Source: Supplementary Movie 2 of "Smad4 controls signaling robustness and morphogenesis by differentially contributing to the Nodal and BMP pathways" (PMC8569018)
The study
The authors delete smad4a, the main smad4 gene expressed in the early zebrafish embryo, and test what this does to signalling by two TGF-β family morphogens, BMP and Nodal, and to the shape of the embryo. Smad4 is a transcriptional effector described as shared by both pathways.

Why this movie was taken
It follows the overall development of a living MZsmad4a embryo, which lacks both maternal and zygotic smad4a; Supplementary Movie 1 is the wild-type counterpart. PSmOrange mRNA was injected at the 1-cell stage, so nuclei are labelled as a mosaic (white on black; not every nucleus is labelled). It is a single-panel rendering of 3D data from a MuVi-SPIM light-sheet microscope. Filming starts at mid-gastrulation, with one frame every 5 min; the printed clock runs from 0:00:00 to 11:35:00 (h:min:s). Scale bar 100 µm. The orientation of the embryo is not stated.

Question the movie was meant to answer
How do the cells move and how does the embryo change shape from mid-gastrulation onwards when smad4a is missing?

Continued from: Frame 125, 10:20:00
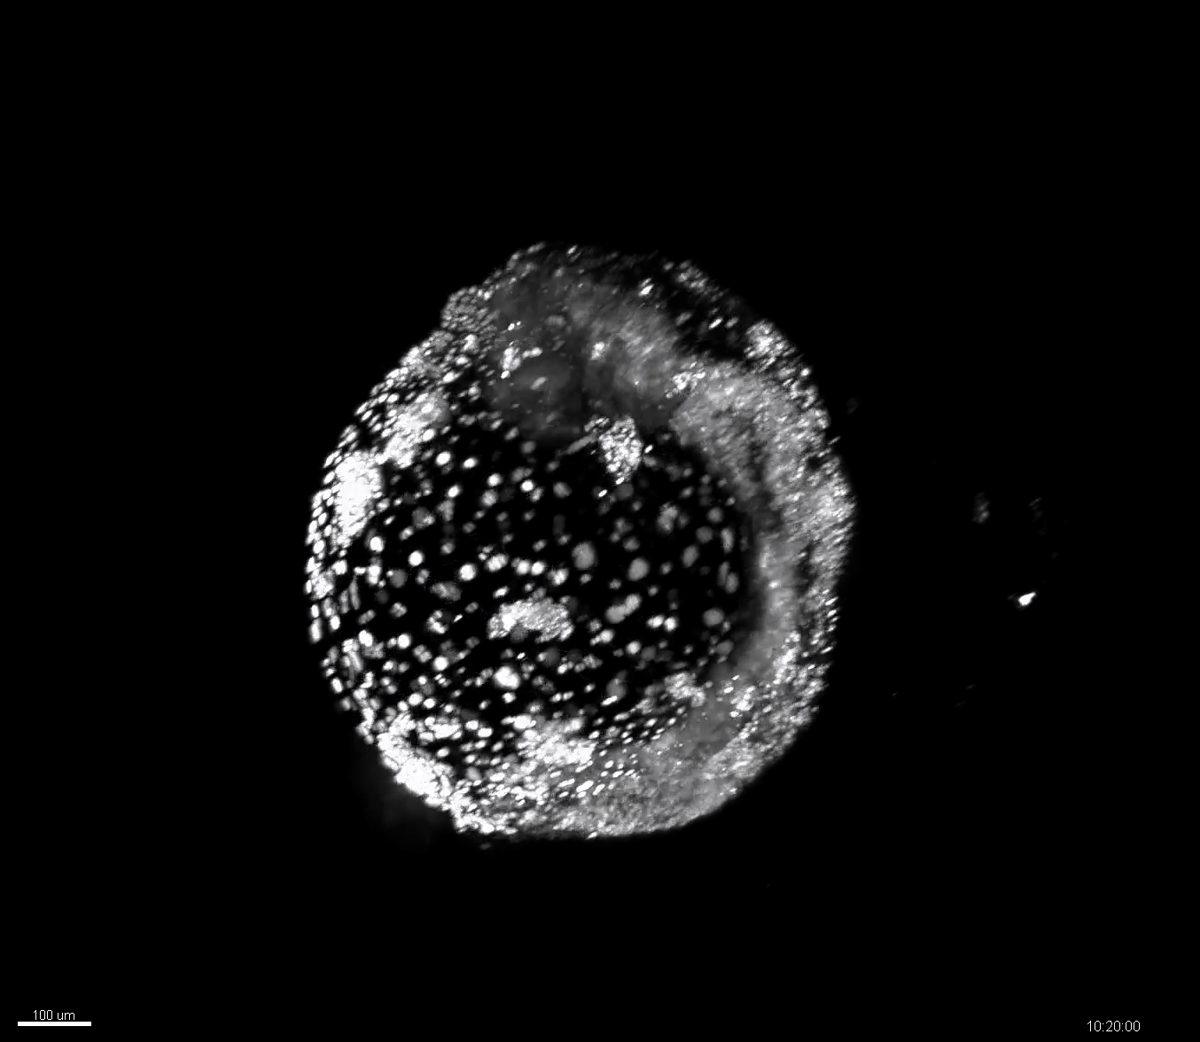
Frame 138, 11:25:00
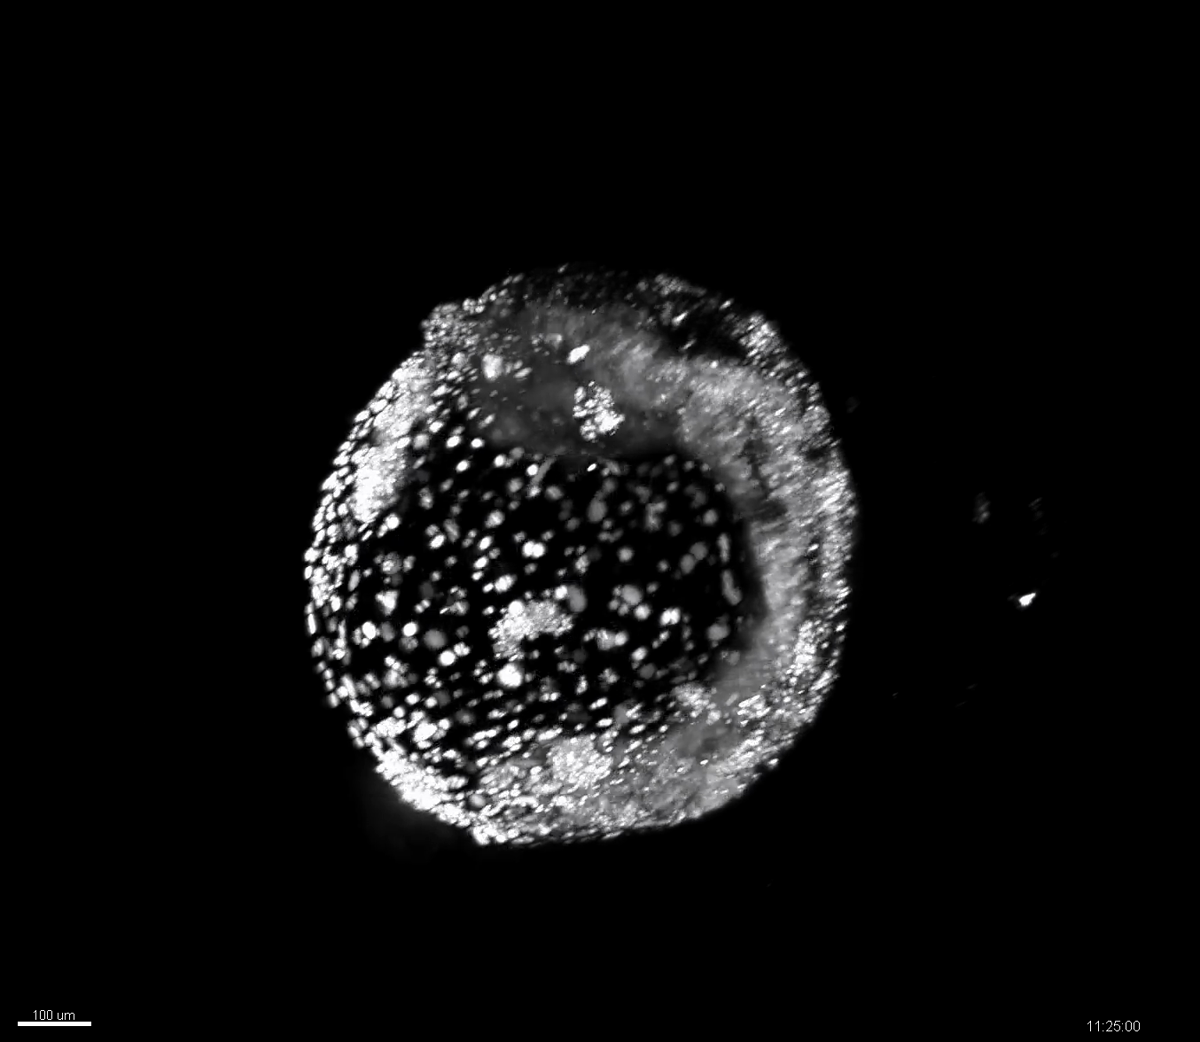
Deep cells without smad4a keep rounding into separate islands, while the embryo's shortening slows: length falls from about 830 to 790 µm and width stays near 750 µm. The mass at the blunter end condenses into a rounded cluster about 80 µm across. The speckled clump barely moves but changes from an arch to a hook as its side limb lengthens, so its cells are still rearranging. On the flank, the compact cluster and its neighbouring streak line up as one band by about 10:50, through joining or overlap.

The island near the knob moves steadily about 55 µm toward it and rounds up, leaving its faint side arm behind; the arm I described at 10:20 was therefore probably a separate structure. Pale, probably yolk syncytial, nuclei move in mixed directions: a few go 30-60 µm toward the blunter end and others 15-40 µm toward the knob. Because the island travelled with the near side during the turn, far-side tilting does not explain its course past these nuclei. It probably migrates, or is pulled, over the yolk surface.

The large surface nuclei stay spread out. The broad tract still curves along the flank to the blunter end, so the islands are leftovers beside a continuous tissue, not the only deep cells.

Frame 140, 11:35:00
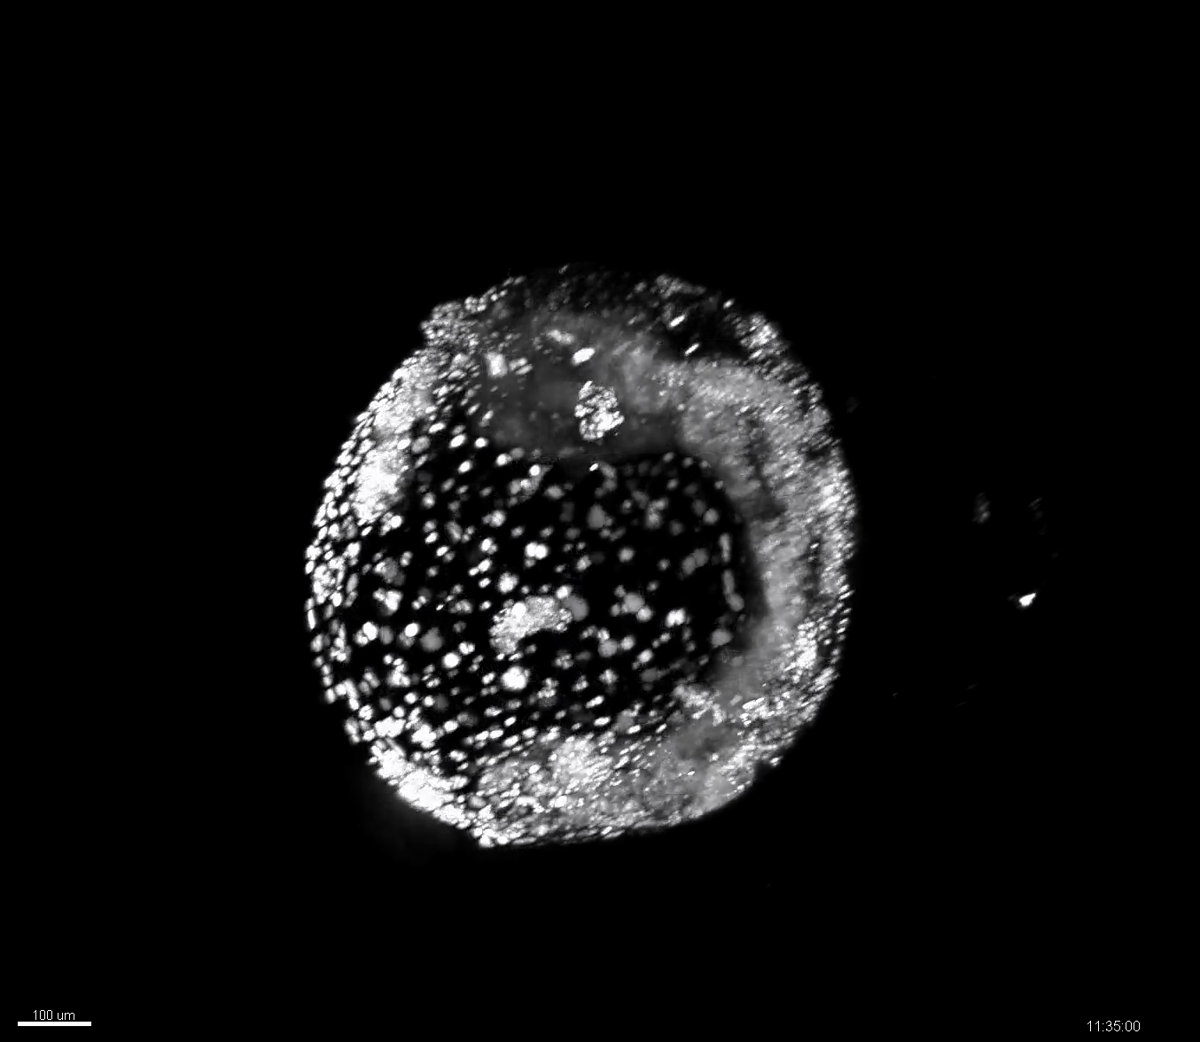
The smad4a-less embryo has nearly settled: length stays near 790 µm and width near 750 µm, and the bodies outside it stay still, so rolling has stopped. A few pale, probably yolk syncytial, nuclei near the hooked clump still drift about 10 µm toward the blunter end, while most nuclei move only a few micrometres in mixed directions and the clump stays in place. Local sliding remains possible, but the motion is too small and uneven to establish it. The island near the knob has stopped but its outline becomes more compact, fitting continued cell cohesion. The blunter-end cluster looks less sharply bounded among neighbouring nuclei.

Over the whole movie, epiboly covered the visible yolk, then the embryo elongated, constricted and rounded up again. Most deep cells ended in a broad tract curving along the flank, a candidate body axis wrapped around the yolk, with scattered islands left on the cleared face. In the wild-type counterpart, a straight axis with distinct head and tail ends has formed by this time. The early elongation and constriction fit dorsalisation from BMP loss, but the late rounding remains unexplained, and nuclear labels cannot show how much Nodal-dependent mesendoderm formed.

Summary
In a zebrafish gastrula, deep cells beneath an enveloping layer spread over the yolk (epiboly) while converging into a dorsal axis; Nodal induces mesendoderm and BMP patterns the dorsal-ventral axis. Here smad4a, the main early source of their shared effector, is missing. The labelled sheet still covers the visible yolk by about 2:05. From 2:20 the near-sphere becomes egg-shaped, reaching about 1,100 µm long by 4:05 and staying there, about 660 µm wide, at 5:05, probably because converging tissue squeezes the yolk. Deep cells vacate the side facing us from about 4:05 and gather into bands and compact islands by 8:00, while large, probably enveloping-layer nuclei stay spread out. The pointed end becomes a constricted knob, then sinks back; length falls to about 920 µm at 9:20 and 790 µm at 11:35. Rolling comes in bursts (7:25, 8:00, and from 9:05, fastest at 9:25) that also shift bodies outside the embryo, so the specimen turns as a whole. It brings far-side tissue to one flank, where a broad curved tract persists to the end.

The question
Without smad4a, epiboly still covers the visible yolk, and marginal nuclei advance at a pace similar to wild type, although closure is hidden and rotation may add to both. What changes is the shape that follows. The wild-type counterpart shows a straight dorsal band by about 2:05, is only about 880 by 725 µm at 5:05, and keeps lengthening to about 1,000 µm with distinct head and tail ends. The mutant is far narrower at 5:05 and then shortens, and its axis candidate curves around the yolk. This fits dorsalisation from BMP loss: embryos lacking BMP signalling elongate by about 12 h (PMC12632381), and expanded somites constrict the yolk (PMC3907431). The four fixed mutants filmed at 24 h are also compact, with tissue bands around the yolk and separate patches of otx2 and myod, so some head-to-tail pattern remains. Nodal-deficient embryos converge and extend poorly (PMC7250581), so the strong stretching hints that some Nodal output persists. Nuclear labels do not resolve internalisation or mesendoderm, so this remains a guess. One mosaic embryo cannot show how variable the movements are.

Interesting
Elongation reverses, which the wild type does not do. Treating the outline as an ellipsoid gives similar volumes at 5:05 and 11:35, so massive yolk loss is unlikely; constriction may relax. I am fairly sure of the rounding because length also falls between rolling bursts (8:45 to 9:05, 9:30 to 10:20), less sure of its cause, because tilting may contribute. Laser cuts across the constriction and myosin imaging, compared with BMP-receptor mutants, would test it.

Deep cells form isolated islands on cleared yolk beneath an apparently intact cover (8:00, 11:35). Clearing itself also happens in wild type, about two hours earlier, beside the axis; the lasting islands are what stand out. Cohesion probably exceeds their adhesion to the substrate, or they may be stranded cells of a distinct fate. I am confident of the islands, not the mechanism. Membrane labelling, cadherin perturbation, fate markers and a cell-death reporter would separate these.

One near-side island travels about 80 µm toward the knob between 9:30 and 11:25 while neighbouring pale, probably yolk syncytial, nuclei move in mixed directions. It may migrate or be pulled over the yolk. My confidence is moderate that it moves relative to its neighbours and low about why. Labelling the yolk syncytial nuclei in a second channel and tracking both in 3D, after subtracting whole-embryo rotation, would test it.

